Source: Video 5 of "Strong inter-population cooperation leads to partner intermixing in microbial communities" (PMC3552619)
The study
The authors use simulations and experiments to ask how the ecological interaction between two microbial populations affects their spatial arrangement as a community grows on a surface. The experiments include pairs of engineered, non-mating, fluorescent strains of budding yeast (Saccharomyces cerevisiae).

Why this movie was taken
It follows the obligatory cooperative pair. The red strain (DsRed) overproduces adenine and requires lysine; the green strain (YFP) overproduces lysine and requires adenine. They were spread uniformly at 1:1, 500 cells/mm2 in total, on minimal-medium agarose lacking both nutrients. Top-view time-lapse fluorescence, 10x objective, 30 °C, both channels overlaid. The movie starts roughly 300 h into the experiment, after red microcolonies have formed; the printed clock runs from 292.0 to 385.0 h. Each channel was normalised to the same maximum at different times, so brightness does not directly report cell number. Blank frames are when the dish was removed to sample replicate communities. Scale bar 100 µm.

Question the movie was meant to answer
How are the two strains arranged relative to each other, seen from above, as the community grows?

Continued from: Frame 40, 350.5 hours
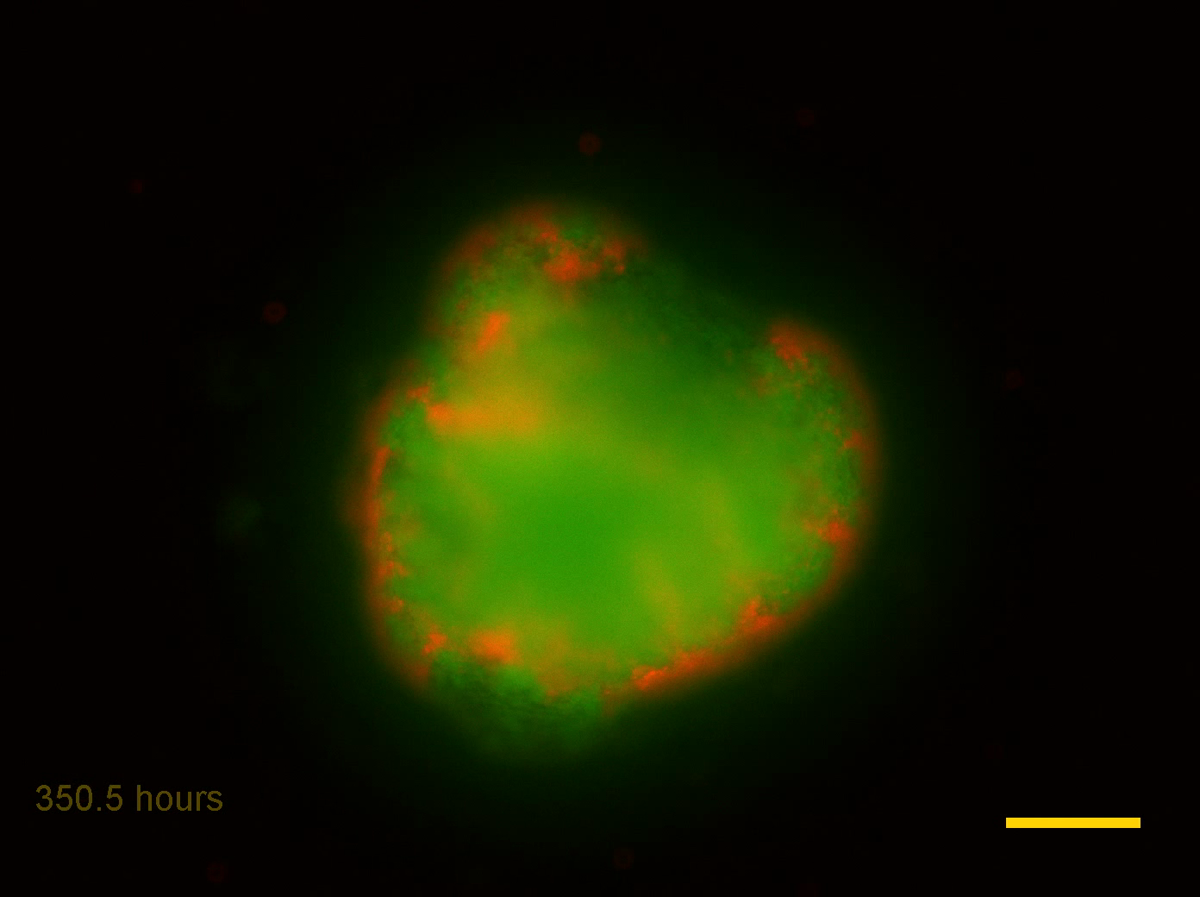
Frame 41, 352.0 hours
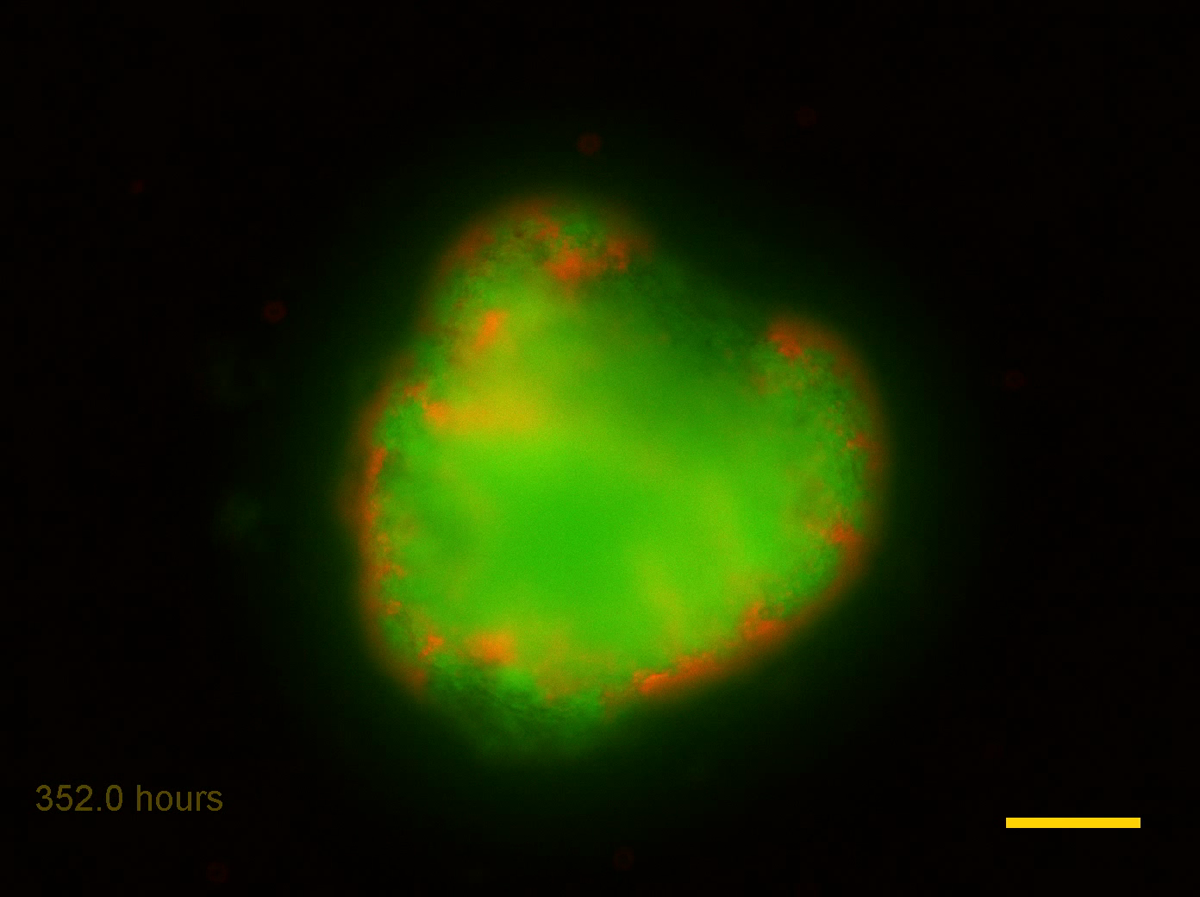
The community keeps expanding at its previous pace, with the partners' arrangement essentially unchanged, as expected over 1.5 h, which is probably well under one division: a closely related cooperating pair grown together in liquid doubled about every 6 h (PMC6402699). DsRed clusters around the rim shift outward by about 2 µm while keeping their shape, and the margin moves by a few micrometres. DsRed patches deeper in the upper lobe hardly move. Rim clusters are therefore probably carried outward by growth in and behind the margin, where both strains can feed each other. The notch of mostly YFP cells does not visibly advance, in keeping with adenine limitation there.

YFP signal rises sharply across the whole cap, too fast and too evenly for cell growth. It regains the peak level it had before the dip, which supports reading the earlier dimming as normalisation. The interior DsRed streaks look less distinct mainly because the YFP signal over them is stronger, so this is not evidence of DsRed cell loss or new mixing.

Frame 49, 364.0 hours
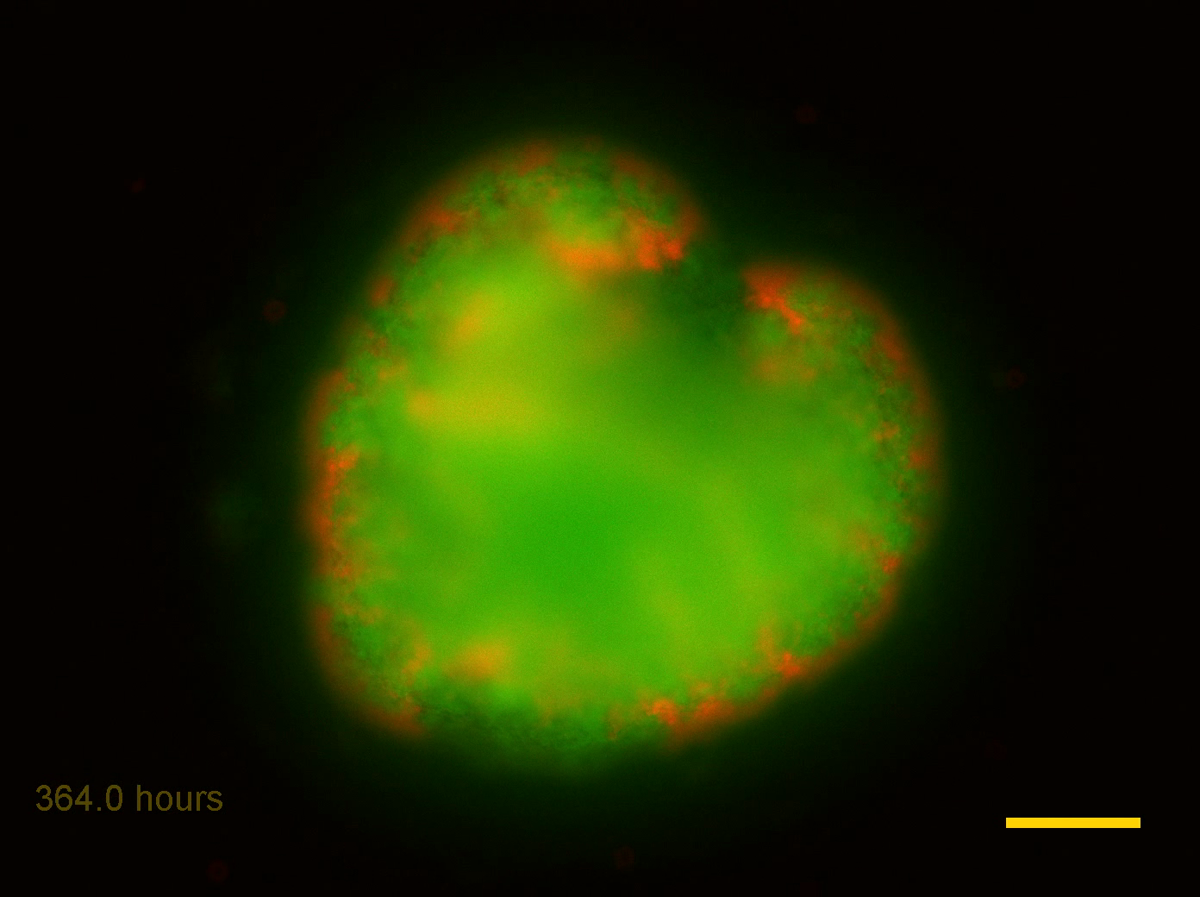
Mutual feeding keeps driving outward growth, and it is concentrated in the mixed margins. The community widens steadily from about 395 to 470 µm, with mixed fronts advancing roughly 30 to 40 µm, while interior DsRed streaks stay nearly in place and blur. Those deeper cells are probably growing little laterally, perhaps because glucose or exchanged nutrients are scarce, or are being buried as the mound thickens.

The mostly YFP notch advances about half as far, roughly 15 to 20 µm, while mixed lobes converge across its mouth, narrowing it from about 115 to 50 µm. Similarly, DsRed-bearing flanks nearly catch up with the far edge of the lower YFP clump. Both fit adenine limitation where DsRed partners are sparse.

Rim clusters move outward and split into smaller patches interleaved with YFP cells, especially on the side opposite the notch. Local birth and pushing, with each strain's growth favoured beside its partner, probably maintain this mixing. The upper lobe overruns one lone DsRed cell that never expanded, and the flank closes to within roughly 25 µm of the detached YFP clump that had been growing ahead of it. Other distant cells show no clear expansion.

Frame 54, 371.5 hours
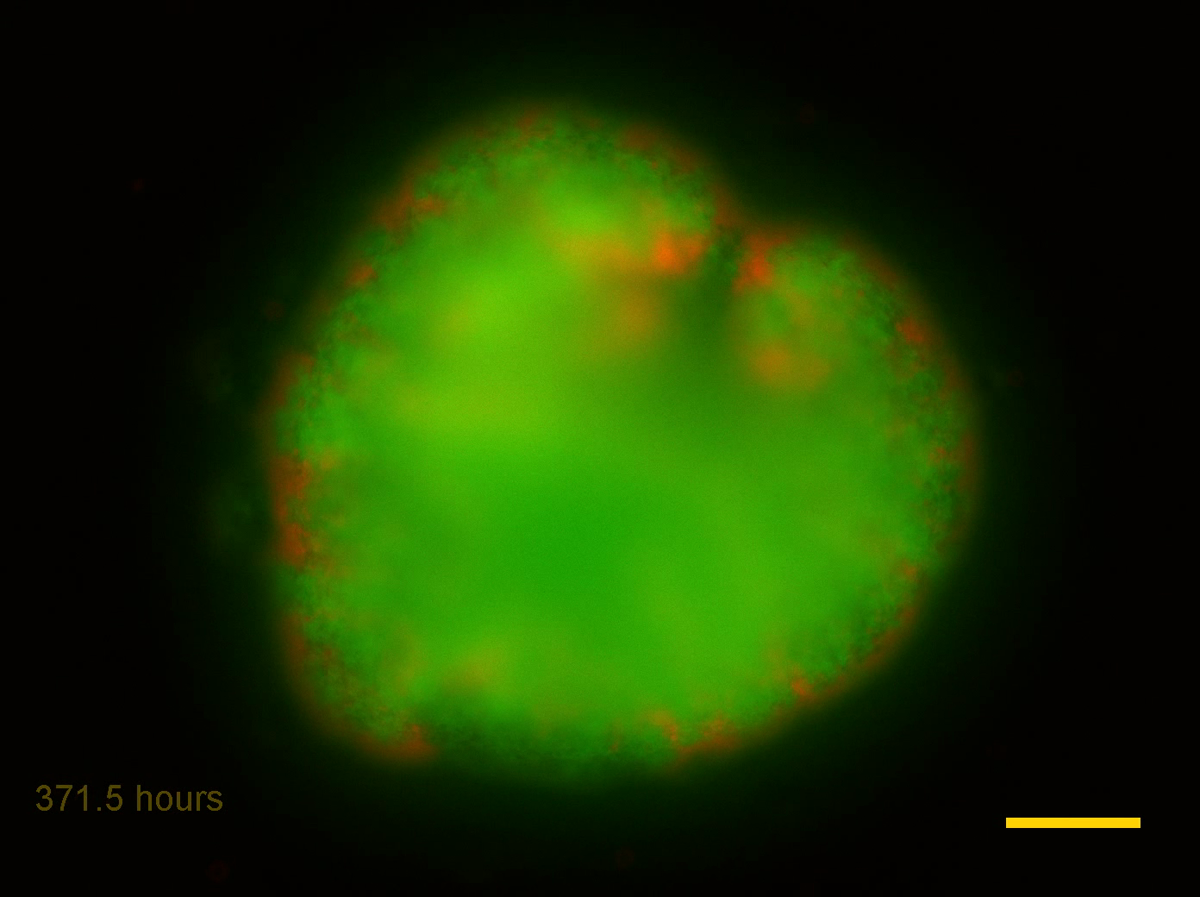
Mutual feeding keeps driving outward growth, and mixed lobes have almost sealed the YFP-rich notch. The community widens steadily from about 470 to 530 µm, with mixed fronts advancing 25 to 30 µm. The lobes meet or nearly meet across the notch mouth, and DsRed clusters on its two sides approach from about 45 to 25 µm apart. The notch therefore closes mainly from its flanks, supporting adenine limitation of the YFP cells within it. The lower, mostly YFP margin likewise advances only about 10 µm.

Two diffuse DsRed patches flanking the inner notch strengthen gradually while other interior streaks fade. Normalisation cannot produce opposite local changes, so DsRed cells there are probably multiplying on lysine from the YFP-rich strip, although focus or movement toward the surface could contribute.

Small DsRed clusters remain interleaved with YFP cells around the rim. A lone DsRed cell near the advancing flank still does not expand.

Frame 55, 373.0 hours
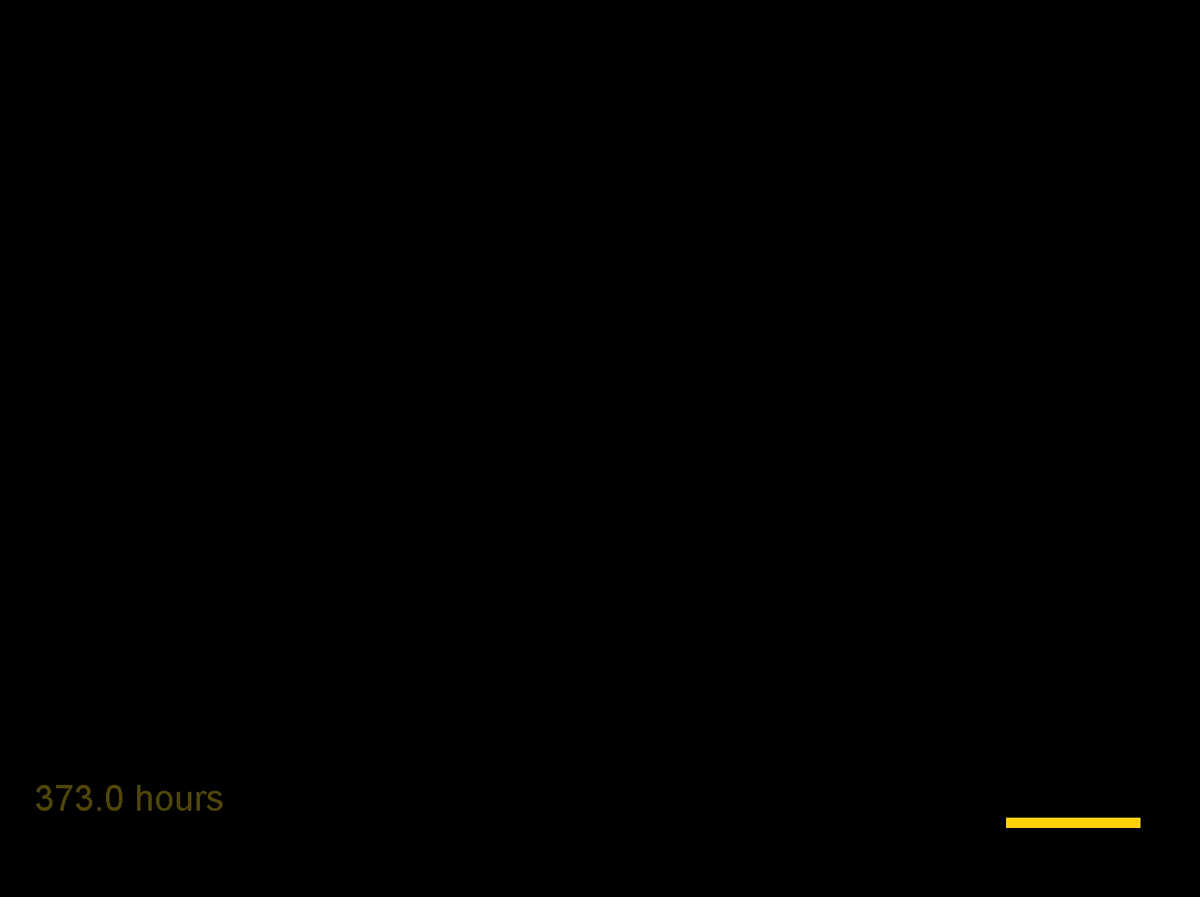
The community was not observed at 373.0 h, so this frame adds nothing about either strain. DsRed and YFP signals are absent even after strong brightening, from the thick mound as well as its rim, as in the blank at 314.5 h. Such a complete, simultaneous loss within 1.5 h fits removal of the dish for sampling replicate communities, not death or loss of fluorescent protein.

The cells probably went on exchanging lysine and adenine meanwhile. At the recent pace of roughly 8 µm of added width per hour, the community would gain only about 10 µm, perhaps less if the dish cooled below 30 °C. Whether the mixed lobes have fully sealed the YFP-rich notch, and whether the DsRed patches beside it are still strengthening, must be judged when imaging resumes, allowing for a change of focus like the one after the earlier interruption.

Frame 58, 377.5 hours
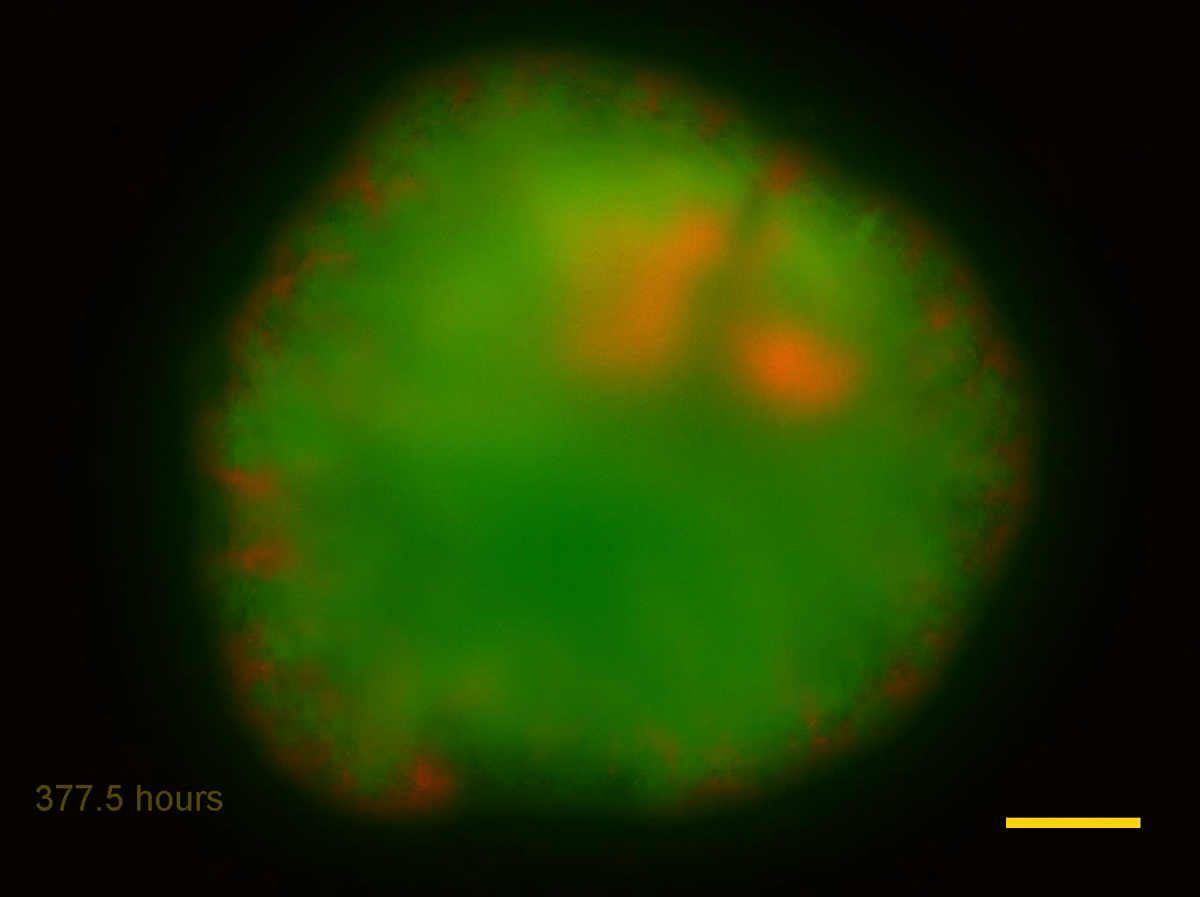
Mutual feeding continued through the interruption, and mixed growth has now closed the mouth of the YFP-rich notch. The community spans roughly 610 by 565 µm, up from about 530 µm wide at 371.5 h, though the blurred rim probably exaggerates the gain. A DsRed cluster sits where the lobes meet, and a dim seam runs inward behind it, probably a groove or thinner cell layer where the two lobes abut.

The two DsRed patches beside the seam are now the strongest DsRed signals in the community, outshining the rim clusters, which normalisation alone cannot explain. DsRed cells there are probably multiplying on lysine from surrounding YFP cells. The patches are blurred while rim clusters remain grainy, so they may be high on the mound, and focus may enhance them.

Small DsRed clusters still alternate with YFP cells around most of the rim. The DsRed-poor lower margin forms a shallow indentation between DsRed-bearing flanks, again fitting adenine limitation.

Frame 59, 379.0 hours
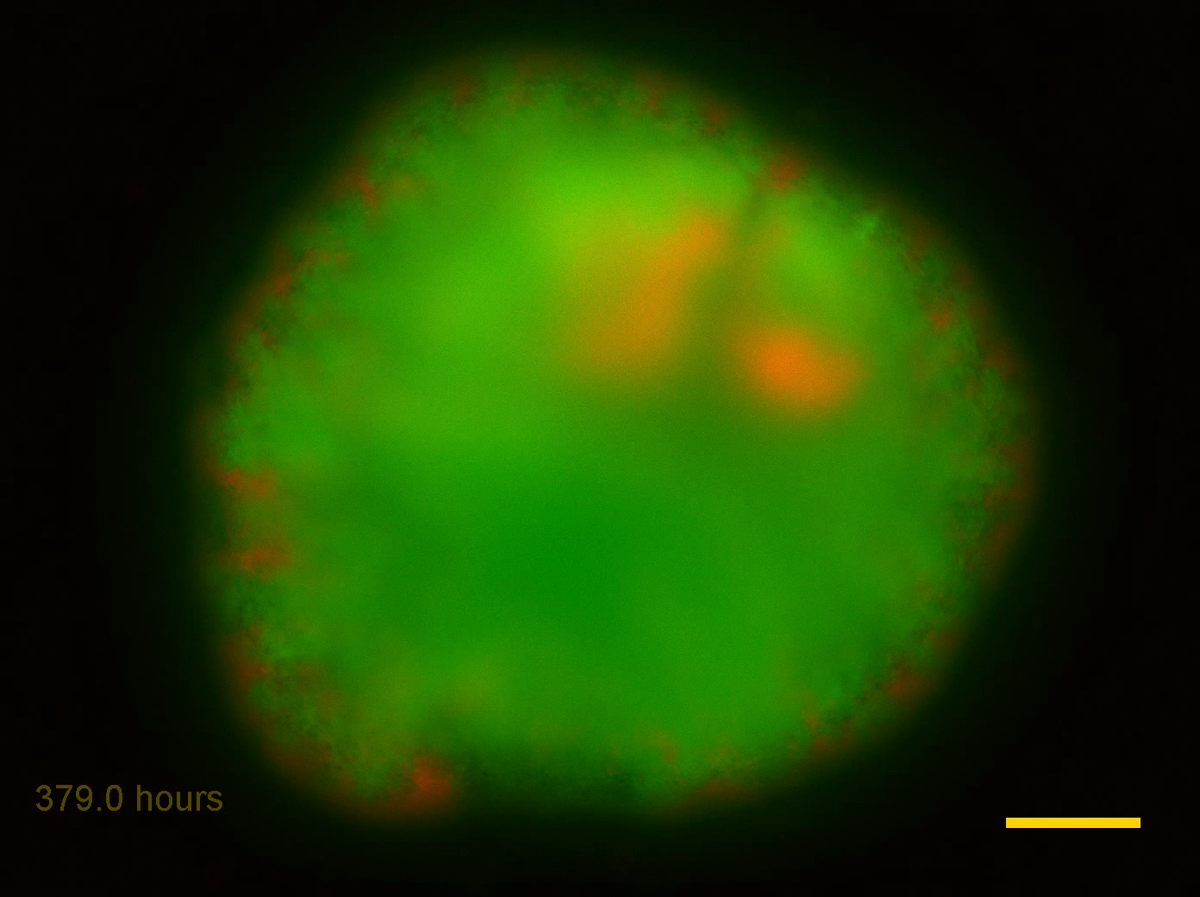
The community keeps its arrangement but barely grows over this 1.5 h. DsRed clusters around the rim move outward by less than 1 µm, against about 3 µm per 1.5 h just before the interruption, and the outline stays near 610 by 565 µm. Growth may have slowed while the cells recovered from handling or cooling, although uneven timing of frames around the interruption would look the same. The stall also contrasts with the large apparent gain at 377.5 h, which blur or refocusing probably inflated.

YFP signal brightens across nearly the whole mound, too quickly and too broadly for cell division, so normalisation is the likely cause. The two DsRed patches beside the seam look more mixed mainly because the YFP signal over them is stronger; their outlines hold, so the DsRed cells have not visibly dispersed or died.

The seam remains visible behind the closed notch mouth. The lobes have therefore met at the rim, but YFP cells have not visibly filled the groove or thinner layer between them.

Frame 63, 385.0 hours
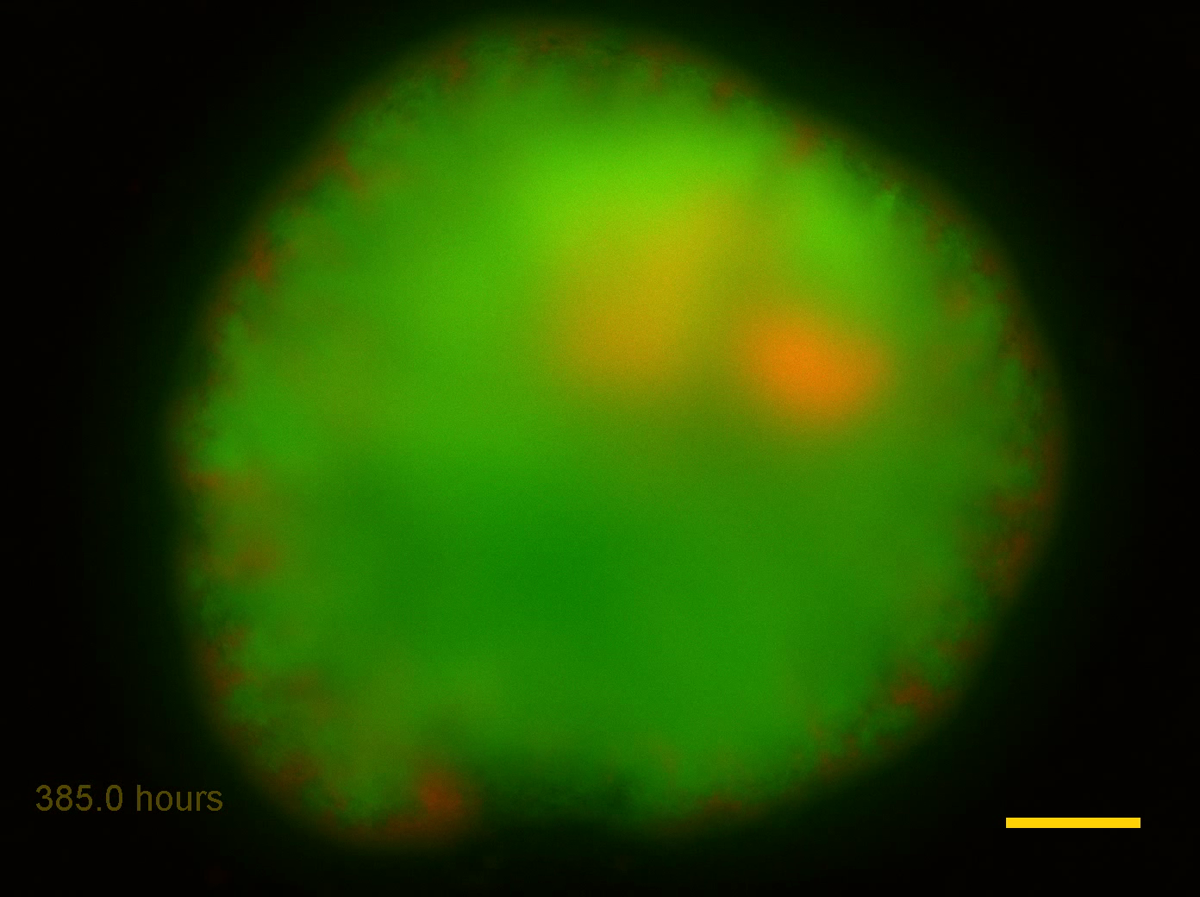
Mutual feeding drives expansion again after a brief lull. Until 380.5 h rim clusters move outward by less than 1 µm; from then on they move about 4 µm every 1.5 h, slightly faster than before the interruption. Recovery from handling could explain this, though uneven frame timing cannot be excluded. The community widens from about 615 to 660 µm, nearly all of it after 380.5 h. DsRed clusters around much of the rim ride outward with the YFP cells between them, and the one at the closed notch mouth moves about 25 µm. Parts of two clusters on the flank opposite the DsRed patches lag and blur as the margin passes them, so cells there are probably being buried. The DsRed-poor lower margin advances only about 10 µm and its indentation deepens, again fitting adenine limitation.

The seam gradually fades, either because YFP cells are filling the groove or because the thickening mound is leaving focus. The two inner DsRed patches diverge modestly: one stays strong, while the other weakens relative to it under stronger YFP signal. Normalisation alone cannot explain that difference; YFP cells may be growing over the second patch.

From above, the partners end intermixed at the rim beneath or beside a YFP-dominated surface, not in clean sectors; their vertical arrangement remains unresolved.

